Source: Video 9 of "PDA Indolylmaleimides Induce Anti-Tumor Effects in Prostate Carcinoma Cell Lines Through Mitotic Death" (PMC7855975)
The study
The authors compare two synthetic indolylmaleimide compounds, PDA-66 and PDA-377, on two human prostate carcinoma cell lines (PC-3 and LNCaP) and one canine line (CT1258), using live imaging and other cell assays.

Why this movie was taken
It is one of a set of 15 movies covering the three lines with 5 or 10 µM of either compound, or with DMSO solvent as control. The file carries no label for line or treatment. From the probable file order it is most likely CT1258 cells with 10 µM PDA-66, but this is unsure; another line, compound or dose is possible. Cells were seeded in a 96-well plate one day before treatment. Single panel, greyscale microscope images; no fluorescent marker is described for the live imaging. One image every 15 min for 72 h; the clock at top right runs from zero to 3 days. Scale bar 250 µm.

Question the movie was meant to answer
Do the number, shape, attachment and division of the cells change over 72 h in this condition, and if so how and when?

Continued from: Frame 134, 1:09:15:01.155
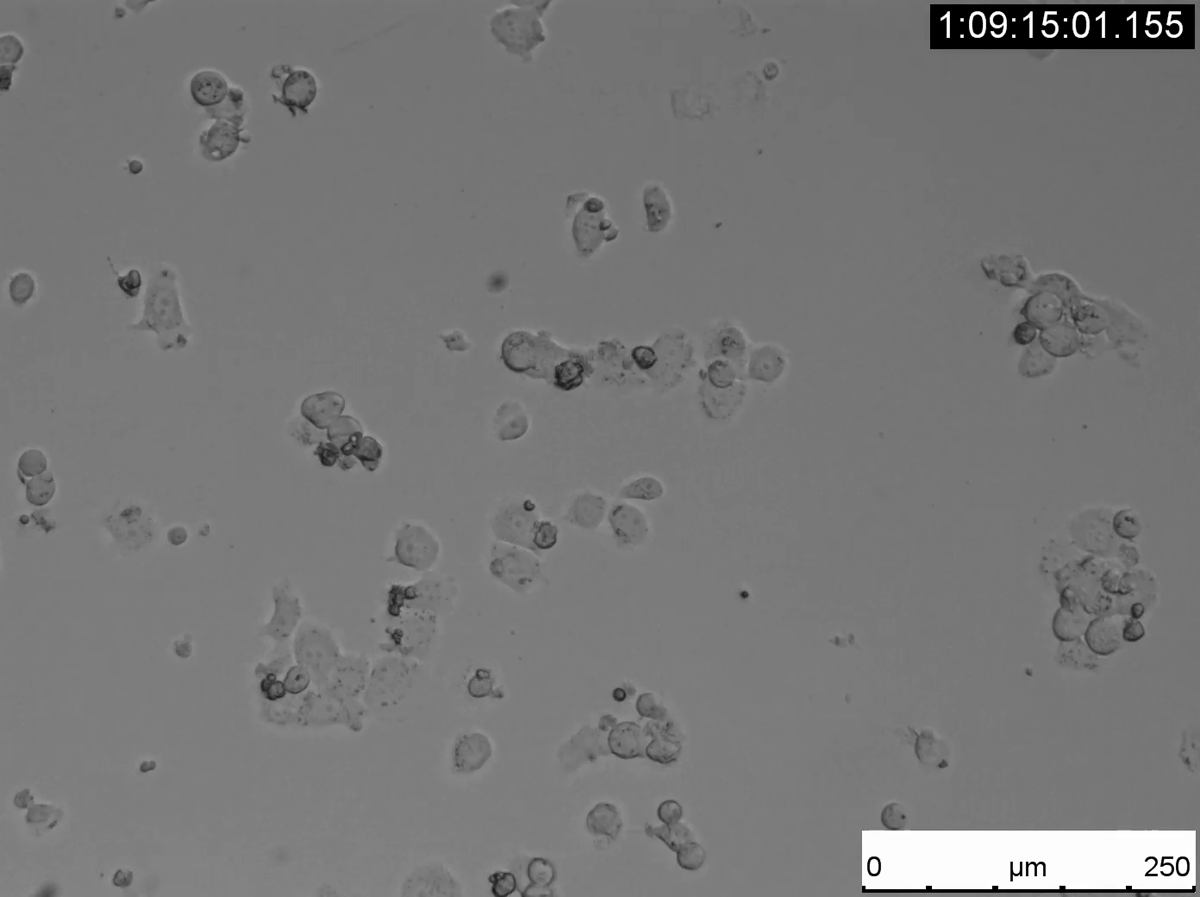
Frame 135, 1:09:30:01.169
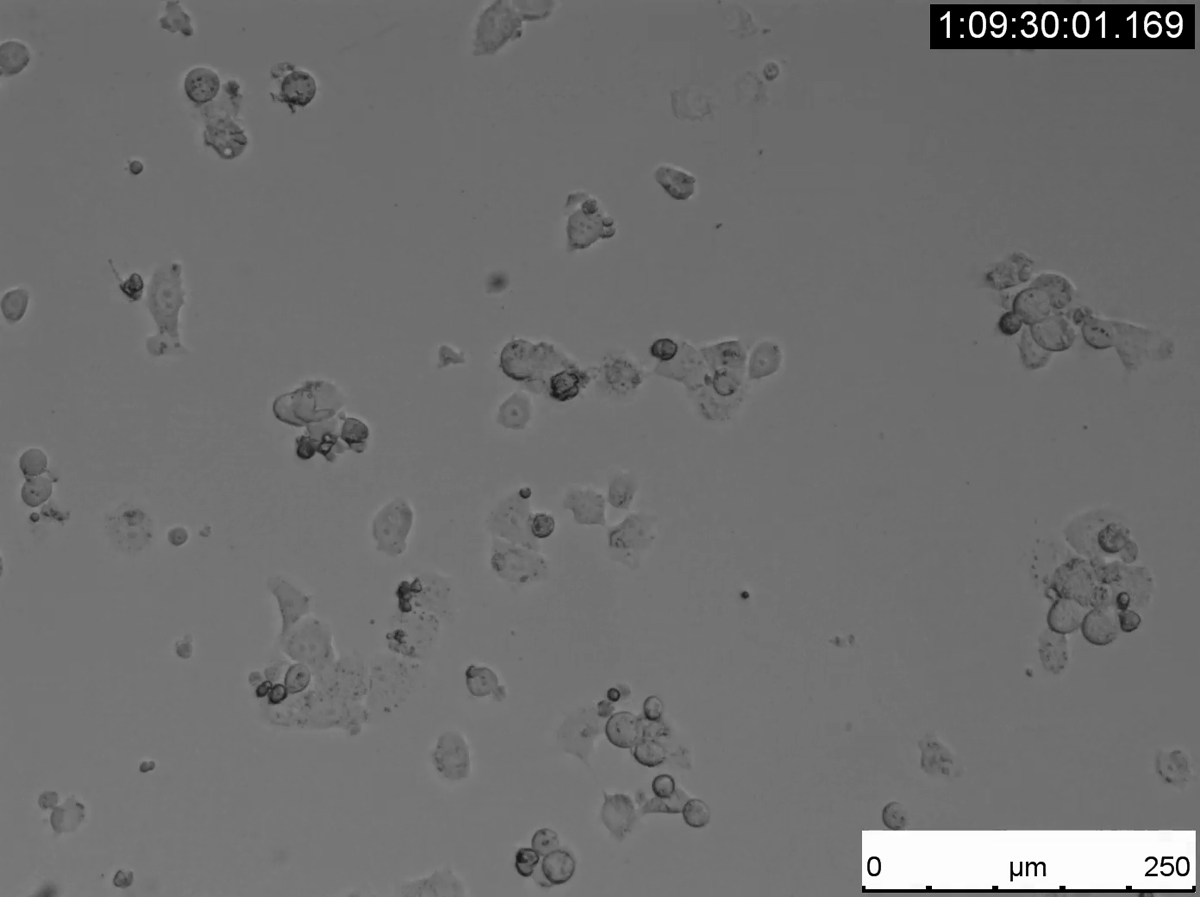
The cells keep breaking and remaking weak contacts by crawling, with adhesion and actin protrusion still working. In the central chain, a flat cell moves right with a dark body on it while its granular neighbour draws inward, opening a gap. The dark body travels with the living cell, again fitting debris stuck to or engulfed by it. Near the lower island, a broad flat cell slides away and elongates, and the three cells to its right become more angular as one shifts and another spreads.

At far right, part of the upper knot's thin margin now looks like a separate, pointed flat cell, so that knot is loosening at its edge.

In the cluster left of centre, the two smooth cells become overlapping ovals, which shows that at least one deforms easily and weakens any arrest reading there. The upper-left sphere stays round and undivided, extending its possible arrest. No division or clear new death appears.

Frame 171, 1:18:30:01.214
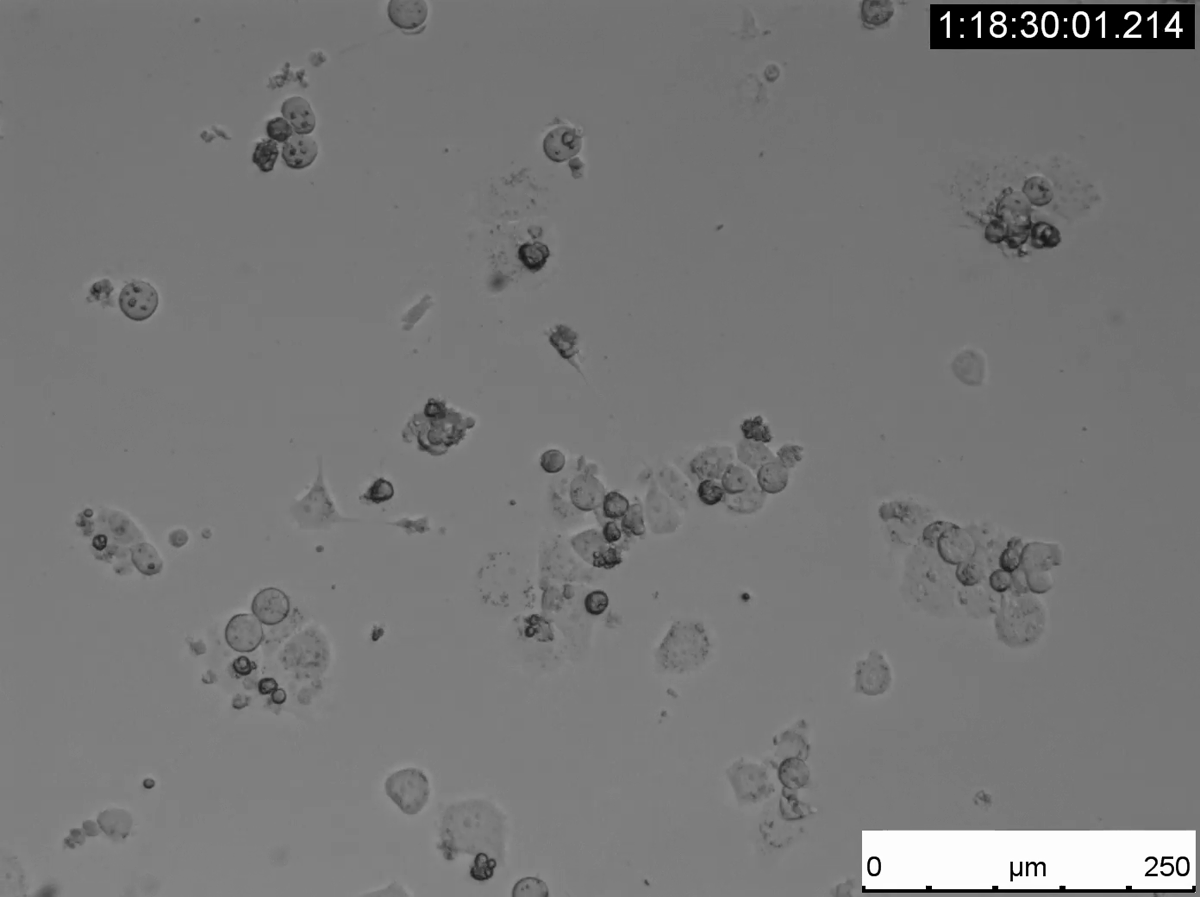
Death is becoming more visible, while surviving cells keep crawling without clear division. In the lower centre, a group of spheres turns into a mass of dark beads around 34:00 to 35:00, consistent with apoptotic fragmentation. At upper right, a loose group becomes dark, knobbly bodies on a thin granular sheet, suggesting death beside a still-attached cell or remnant. Debris alone is not proof of death, however: in the left part of the close-up, a sphere surrounded by fragments by 40:00 flattens into a thin sheet at 41:15, then gathers itself and the fragments into a knobbly clump by 42:30, so a contractile cell probably still lies beneath.

Two new arrest candidates appear. A triangular cell at left rounds up by 36:30 and stays undivided for six hours, with dark inclusions that could be vacuoles or nuclear material, and measures about 29 µm. A lower-island sphere lasts as long; the equally large one beside it by 42:00 is a flat neighbour that rounds up.

The lower island stretches into a chain by 39:30, then breaks apart, so adhesion and motility persist. Crowding interrupts tracking of the old upper-left sphere, though one with similar inclusions is still round there, leaving a very long arrest possible.

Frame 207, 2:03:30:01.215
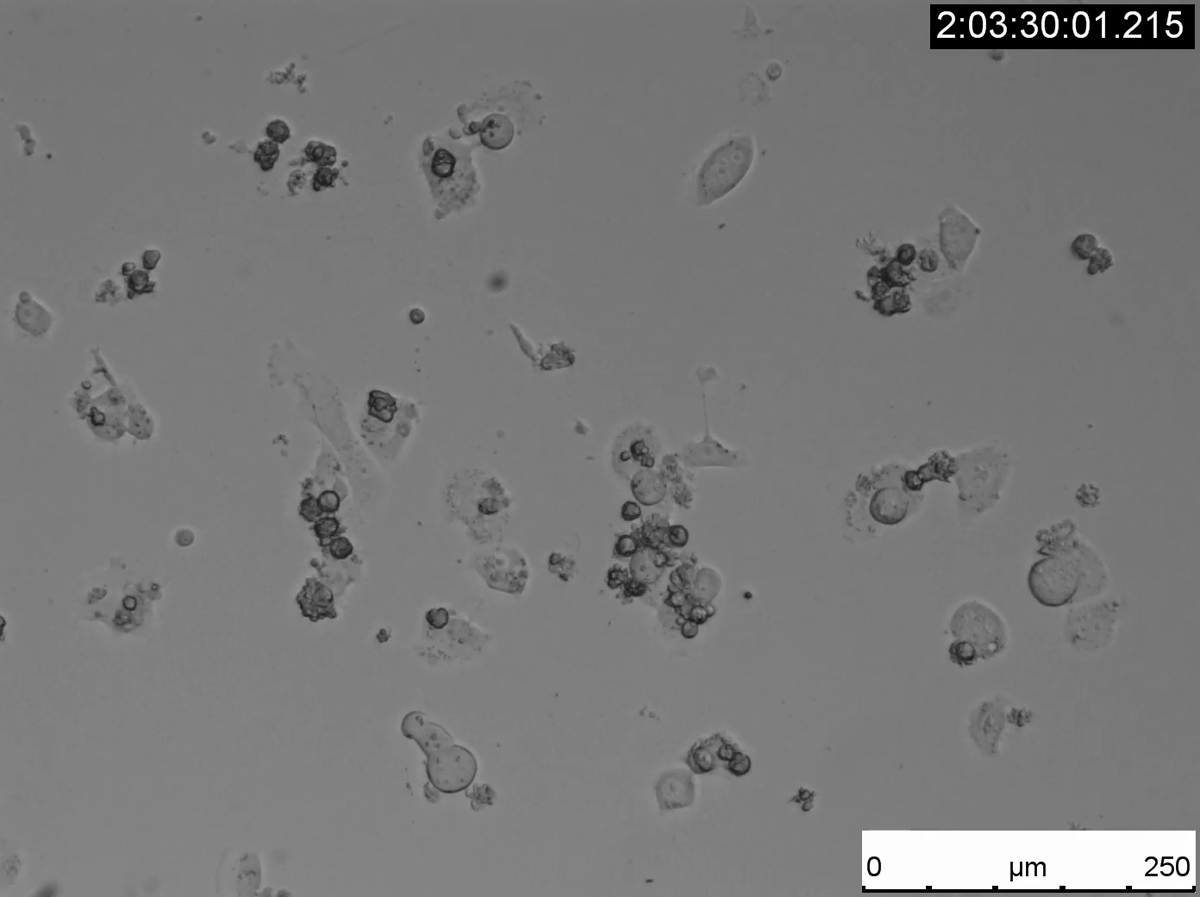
Death now follows rounding in several trackable cells. The inclusion-bearing sphere at left, round since about 36:30, keeps a smooth outline through 44:45, buckles by 45:30 and is a dark, knobbly cluster by 46:15; roughly nine hours of rounding ending in fragmentation fits mitotic arrest followed by apoptosis. The two upper-left spheres give way to similar dark beads by 46:15, which then stay fixed. Long arrest is apparently not required: at far right, a flat cell rounds up by 47:45, erupts in blebs at 49:00 and is a pair of dark, shrunken bodies by 49:45.

Survivors still spread. In the close-up, the knobbly clump yields a smooth cell by 44:00, which later flattens, confirming a living cell under the debris. Another cell spreads broadly around 47:00 and ends as a long, thin sheet, so actin protrusion and adhesion persist.

No clean division appears, and the lower dumbbell is two cells. A sphere with inclusions, round from 43:30, drifts against a flat, debris-bearing cell by 49:30; it then elongates while the flat cell rounds into the larger lobe by 51:00. Dark remains increase and gather with survivors, indicating mounting loss of viable cells.

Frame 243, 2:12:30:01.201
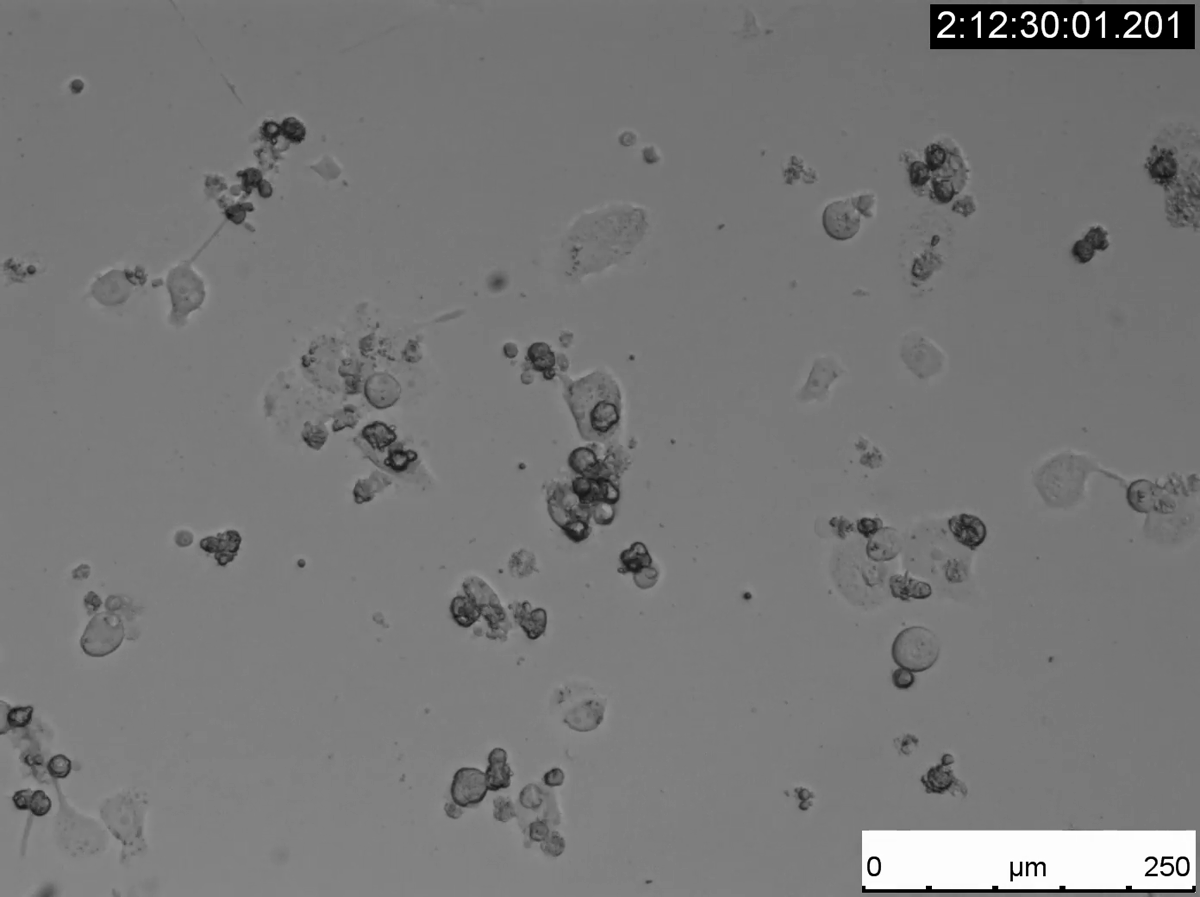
Death after rounding continues, and its start is abrupt. In the lower dumbbell, the larger sphere, smooth through 54:45, erupts in blebs at 55:00; by 57:00 the blebs have merged into a dark-rimmed, lumpy oval that no longer moves, and its pale partner erupts in turn at 59:30. At lower right, a flat cell rounds up at 56:00, stays undivided through 59:15 and is a beaded mass by 59:30. All fit apoptosis, perhaps after failed mitosis, though other causes are possible.

Rounding is not always fatal. The spindle cell at upper right becomes a sphere by 54:45; at 57:30 it is a small core on a wide, thin margin, and by 60:30 it is one broad, granular cell, fitting slippage or simple reattachment. Other spheres last longer: one at lower left, round from about 52:00, is still single and now oval, and another drifts across the upper field carrying debris, so it is poorly anchored.

The upper-left beads I called fixed shift after 59:00, when a thread links them to a neighbouring cell group, which probably drags them. No clean division appears.

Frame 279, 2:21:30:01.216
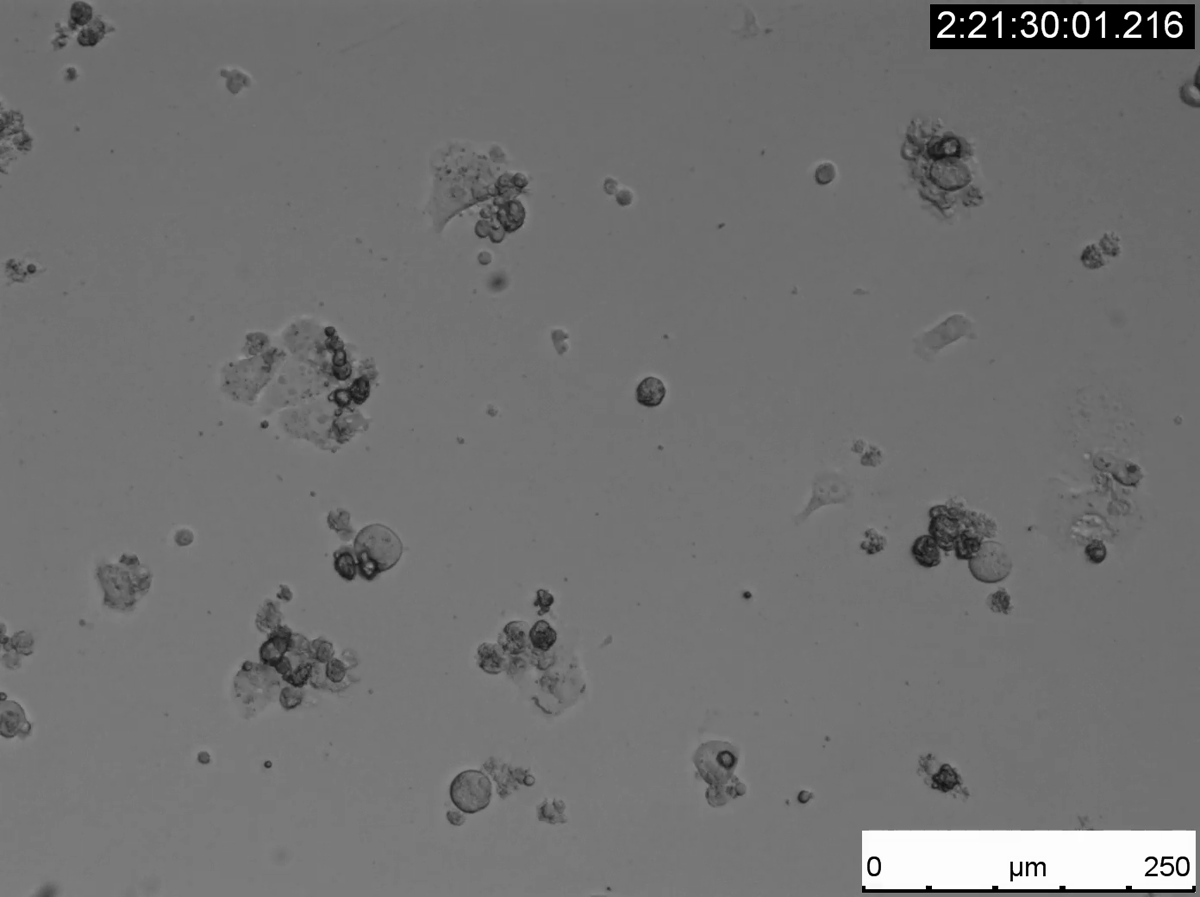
Long-rounded cells now take different exits, none with a visible division. At lower left, the sphere rounded since about 52:00 stays compact until at least 66:00, elongates, is a flat spindle by 68:00 and then a shrunken, granular body. A large lower-right cell, round since about 56:45, spreads into one very thin cell by 68:00, after more than ten hours. A cell near the top that rounded by 64:00, about 38 µm across, also flattens singly by 68:00. Mitotic slippage fits these two, though non-mitotic detachment is possible, and their size would suit cells that keep growing without dividing.

In the right-hand cluster, a flat cell rounds up beside a sphere by 62:30; by 66:30 one of the pair has become a granular, beaded mass, consistent with apoptosis. The lower central sphere is not an arrested cell: it is the lumpy body left by the cell that erupted in blebs, and it now smooths and swells from about 28 to 31 µm without moving, most likely a dead cell taking up water.

Survivors keep crawling: central groups merge around 65:00, then separate, carrying dark bodies with them. One newly rounded cell leaves that cluster with its dark bodies attached. Debris now accompanies most remaining living cells, and replacement by division is not evident.

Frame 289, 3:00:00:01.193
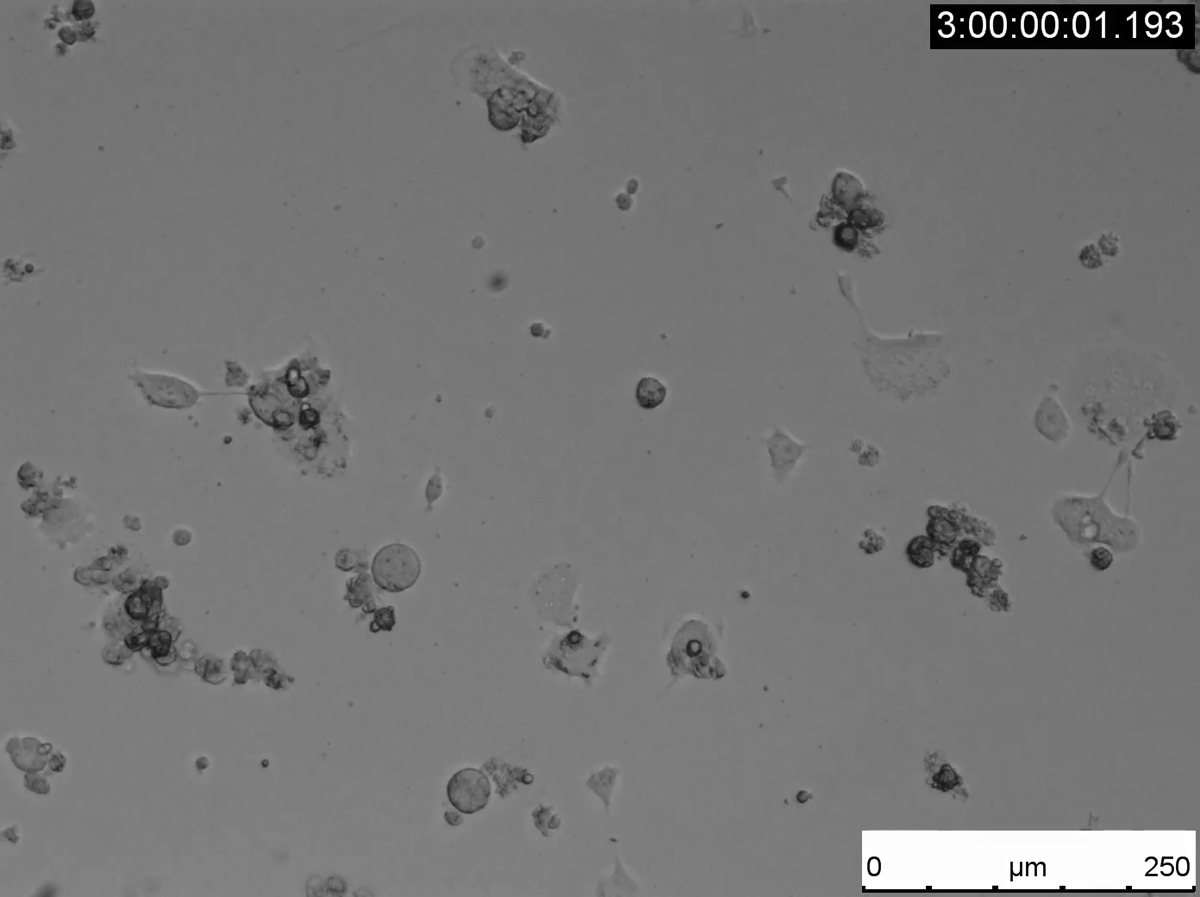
At the end of the recording, the population is a mix of motile survivors and dead cells, with no replacement by division visible. At right, the smooth sphere in the dark cluster is intact at 70:00, but beaded material lies in its place by 70:30, fitting abrupt apoptotic fragmentation. The lower central sphere stays in place and reaches about 33 µm, supporting swelling of a dead cell. The pale sphere at left, about 37 µm, is smooth, but whether it is arrested, enlarged or swelling cannot be told here.

Survivors still polarise and grip. From the upper-right cluster a cell crawls out by 70:45, spreads a broad lamella and trails a long tail, leaving its dark bodies behind. A spindle cell leaves the left cluster, drawing a thin thread. In the lower centre, debris leaves a flat cell and moves about 90 µm within 15 minutes to meet the left cluster, so it probably drifted or was pulled; two flat cells there later separate, probably after overlapping.

Over 72 hours, proliferation failed while death accumulated: cells and remains cover about 13% of the field at the start and 14% at the end, while dark material rises roughly tenfold. This is consistent with spindle disruption, but the condition is unlabelled and no spindle is visible.

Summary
These probable CT1258 carcinoma cells grip plastic through adhesions, spread by actin protrusion, and must round up on a working spindle to divide. At time zero many are flat and grouped in islands. By about 3.5 h the central island disperses, and by 9 h compact, rounded cells are much more common. Brief rounding is often reversible, since cells re-spread, crawl and regroup within 15 to 30 minutes, so actomyosin and adhesion keep working throughout.

Other cells stay round far longer, from the first hour onward: about 3 to 4 h in three early spheres, 5 h near the top (10:15 to 15:15), and up to about 14 h in one (13:00 to 27:00). Many exits are abrupt. Some spheres buckle into lobes, contract and flatten as a single cell, while others erupt in blebs and fragment (the left-hand one by 46:15). Mitotic arrest ending in slippage, failed cleavage or apoptosis fits, but chromosomes are not visible. Dark remains rise from about 0.3% of the field to 1% by 18 h and 3% by 60 h. By 72 h they form large clumps beside a few smooth spheres and spread, motile survivors. I identified no clear division, so losses were apparently not replaced.

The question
Yes, in this condition, though the movie answers only partly. Shape and attachment change first: islands at 00:00 give way to scattered, compact cells by 09:15. That early change is probably not the drug's signature, because Video 7 of the set shows it too. What differs is division. In Video 7, unlabelled but probably the solvent control for this line, spheres split within one or two frames and the area covered by cells grows from about 10% to 85%; here it stays at 12 to 16%, and none of the rounded cells followed leaves a pair of daughters. Number shows no clear trend through the first day and a half. By 33:30 cells are largely clustered, and by 72:00 intact cells are clearly fewer by eye. Crowding and migration across the field edge could hide divisions. Without a confirmed label or a chromosome marker, neither the compound nor mitotic arrest is established, although PDA-66 is reported to depolymerise tubulin and to trigger a probable spindle-checkpoint arrest in canine lymphoma cells (PMC5085236).

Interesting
1. Living cells become unusually large. Spheres measure about 19 to 24 µm on the first day, 27 to 29 µm at 26 to 39 h, and 35 to 38 µm at 61 to 65 h in two that later re-spread, so these were not dead. Growth through failed divisions, giving polyploid cells, would explain it and is a guess; enlarged, multinucleate cells are reported in these lines after another anti-mitotic compound (PMC6888667). Size alone misleads, because the lower central sphere at 72:00 (33 µm) is the swollen body of a cell that blebbed at 55:00. DNA-content cytometry, a histone reporter and a membrane-permeability dye would separate these.

2. Living cells carry dark bodies for hours. One near the top carries a dead neighbour from 12:45 for about 13 h, and another cell leaves its load behind around 70:45. Survivors may engulf apoptotic neighbours, or debris may simply stick to them. Joint movement is well supported, uptake is a guess. Labelling dying cells with a pH-sensitive dye would show internalisation.

3. Several spheres end hours of quiet rounding with a sudden contortion (03:15, 04:00, 11:30, 19:00), then flatten as one cell. The cortex may be attempting cleavage without a spindle to place the furrow. The sequence is well supported, the mechanism is a guess. Myosin, cyclin B and microtubule reporters would test it.

